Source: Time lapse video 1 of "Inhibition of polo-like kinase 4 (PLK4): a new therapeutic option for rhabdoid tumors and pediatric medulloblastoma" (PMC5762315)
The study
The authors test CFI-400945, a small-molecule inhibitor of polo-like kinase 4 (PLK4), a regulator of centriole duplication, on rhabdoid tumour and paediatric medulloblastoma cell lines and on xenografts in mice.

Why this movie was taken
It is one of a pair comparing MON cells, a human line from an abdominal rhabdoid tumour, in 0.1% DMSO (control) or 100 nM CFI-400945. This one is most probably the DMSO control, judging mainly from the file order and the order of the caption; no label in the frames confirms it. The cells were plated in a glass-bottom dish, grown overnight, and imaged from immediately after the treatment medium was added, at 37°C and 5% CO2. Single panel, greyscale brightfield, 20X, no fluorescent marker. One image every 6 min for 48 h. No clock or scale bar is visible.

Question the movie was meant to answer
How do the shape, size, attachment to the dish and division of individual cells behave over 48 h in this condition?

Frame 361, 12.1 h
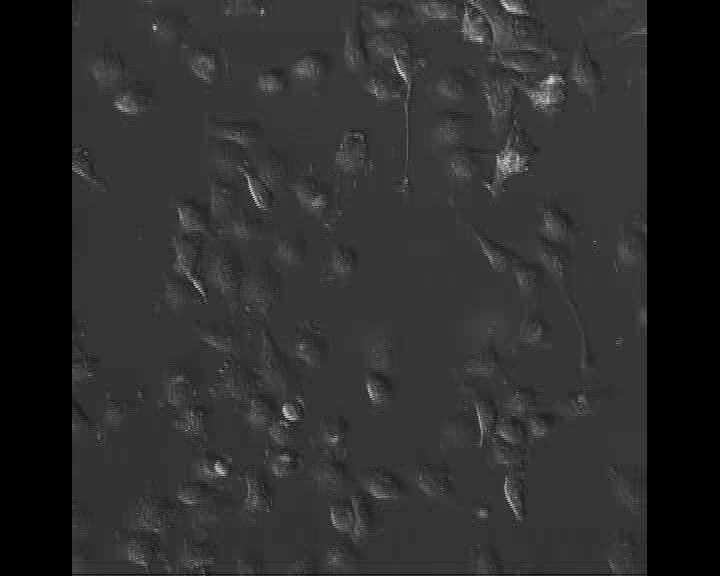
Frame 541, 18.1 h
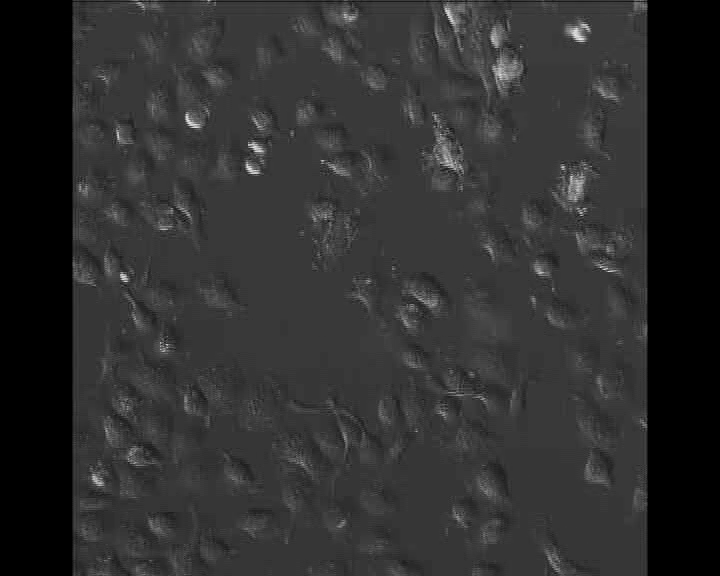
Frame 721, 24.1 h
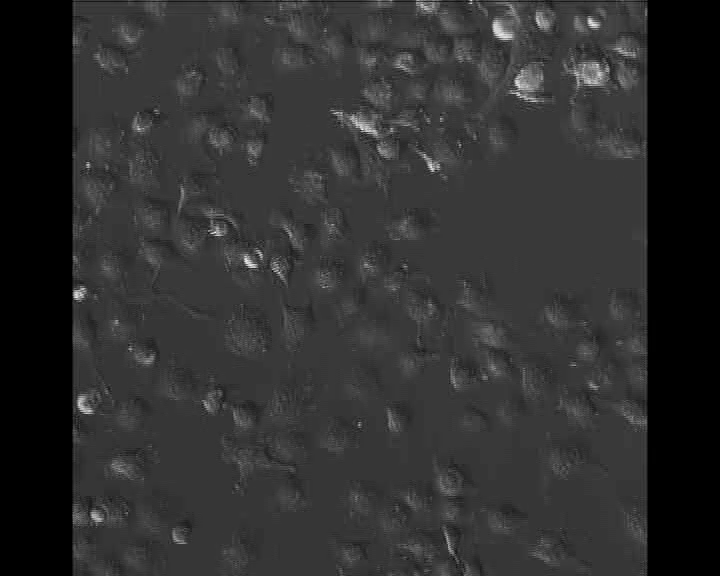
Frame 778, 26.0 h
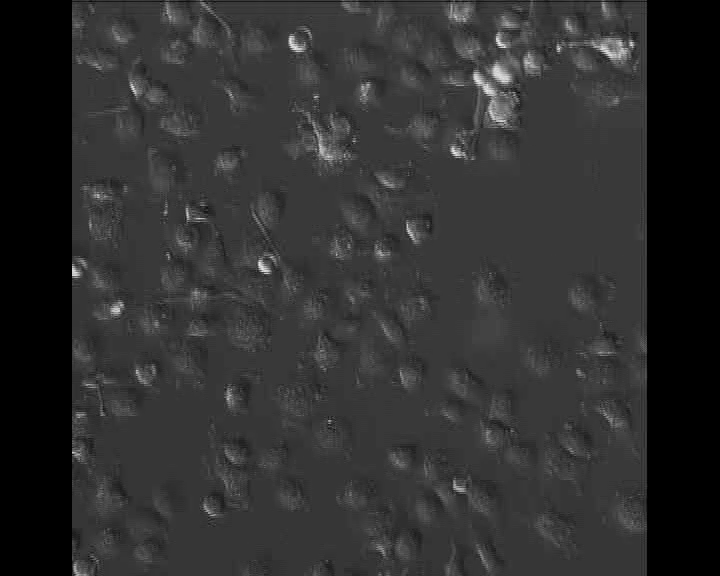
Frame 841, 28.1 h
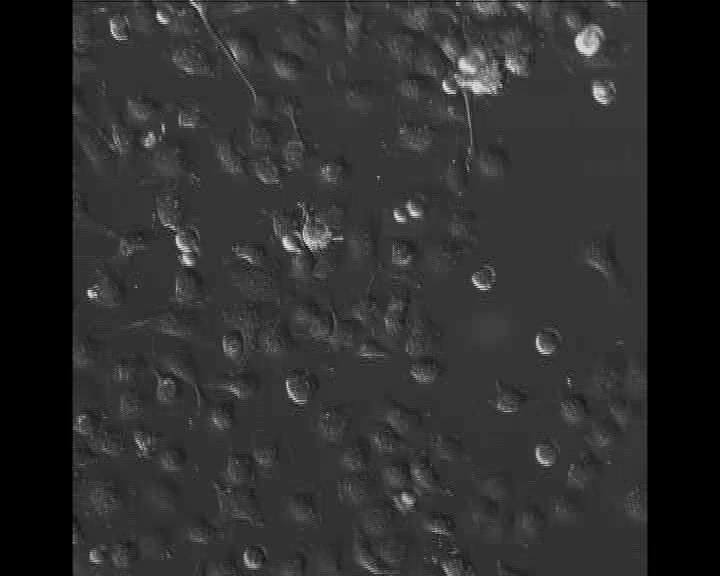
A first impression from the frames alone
Sister cells readhere very unequally. After three clear two-way cleavages, one sister flattens within minutes while the other stays small, round and refractile: for over an hour in two cases, and from 18.0 h to about 25.7 h in the third. Other sisters flatten together, so this is not obligatory. Known work shows that retraction fibres and residual integrin adhesions guide respreading; an unequal share of these, or damage in one sister, is inference.

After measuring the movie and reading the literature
One sister cell stays round after division
In 6 of 29 early divisions of these tumour cells one daughter flattened quickly while the other stayed round for about half an hour to seven hours, and in the three clearest cases the round one came to overlap its sister, as expected from tilted divisions that are already described in print.

The decisive test, imaging depth or adhesions through mitosis, cannot be run here, so the cause is untested. What is seen is timing and shape.

Most of these cells round up, split, and both daughters flatten promptly. In all three named divisions one daughter instead stays round and refractile: 66 min, 90 min and about 7.3 h. The retained body is daughter-sized and keeps its brightness in the two cases measured. The first two then plainly flatten. The third only dims and blurs, and in its last two hours another round cell touches it.

In 27 early divisions found by a detector and checked by eye, 23 had both sisters flat within 18 min; four took 36, 54, 60 and 444 min. With the two named divisions the detector missed, that is 6 of 29. These are too few to tell two classes from one long tail. Two early cleavages in the drug movie behave likewise.

The best reading for the three named divisions is geometric: one daughter ends on or against its sister and cannot reach the glass. One image after cleavage the sisters had closed to 11 px or merged in these three, and in none of 23 prompt divisions. In the first, a flat cell lies under the round one; in the second, the round cell moves off the flat one and spreads. Against a general claim, the other three delayed divisions showed no overlap, and in one the flat sister walked away while the other stayed round. The comparison is also biased, since two overlapping cases were known beforehand. The first reader's idea of unequal fibres or adhesions is neither supported nor excluded; damage is unlikely for the two that spread.

The source paper says both daughters reattach. Figure 6A pictures one round daughter against a spread sister without comment, and Figure 12 labels the movie as DMSO.

The phenomenon is known. Ganguli and colleagues measured asymmetric respreading in 37% of Ras-V12 divisions against 2.5% of controls, and showed that oblique divisions leave only one daughter on the substrate. Taneja and colleagues tied mitotic adhesions to spindle tilt and unequal attachment. What is left as new is a 7 h delay in one cell of uncertain late identity, so interest is low.

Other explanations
1. Unequal retraction fibres or adhesions without stacking (about 25%). For: 3 of 6 delayed divisions show no overlap; B's mother keeps a tether at one end. Against: no label, so untested; published work makes fibre loss a cause of tilt, so the two may be one mechanism.
2. Damage in the round sister (about 5% for A and B, 15% for C). For: over 7 h in C, and full spreading of C is not clearly seen. Against: no blebbing or break-up seen; A and B spread fully.
3. Unrelated neighbour or swap (under 5% for A and B, about 10% for late C). For: the second body beside C from about frame 700. Against: cleavage and tracks are continuous before that.
4. A single continuous distribution with a long tail: not excluded. 36, 54, 60, 66, 90 and 444 min against 23 at 18 min or less are too few to show two classes. The correlation of sister delays was not measured.

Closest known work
PMC7614879 (Ganguli and colleagues 2023, opened): same phenomenon. 37% of Ras-V12 MCF10A divisions respread asymmetrically against 2.5% of controls; X-Z imaging shows oblique divisions leaving only one daughter on the substrate; severed retraction fibres implicated; asymmetry resolves later. Differs in cell type and in its 20 min area measure. What is left: the cell line and a delay of about 7 h in one cell.
PMC4949487 (Taneja and colleagues 2016, opened): mitotic adhesions, spindle tilt and unequal daughter attachment; no hours-long delay in the passages read.
PMC4323648 and PMC6959978: abstracts only, not opened; spindle orientation to the substratum and telophase correction.

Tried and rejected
Flat sisters could not be segmented in this compressed video, so the overlap test uses bright peaks only. A claim that stacking explains all delayed divisions was dropped after a check (3 of 6). Division 3 was removed from the counts: its track jumped to other cells (+486 min; under half an hour by eye). Late divisions were viewed but not counted because of crowding; similar cases appear at frames 814-817, and at frame 820 both sisters stay round for about two hours. Successive stored images all differ, so no repeated images.

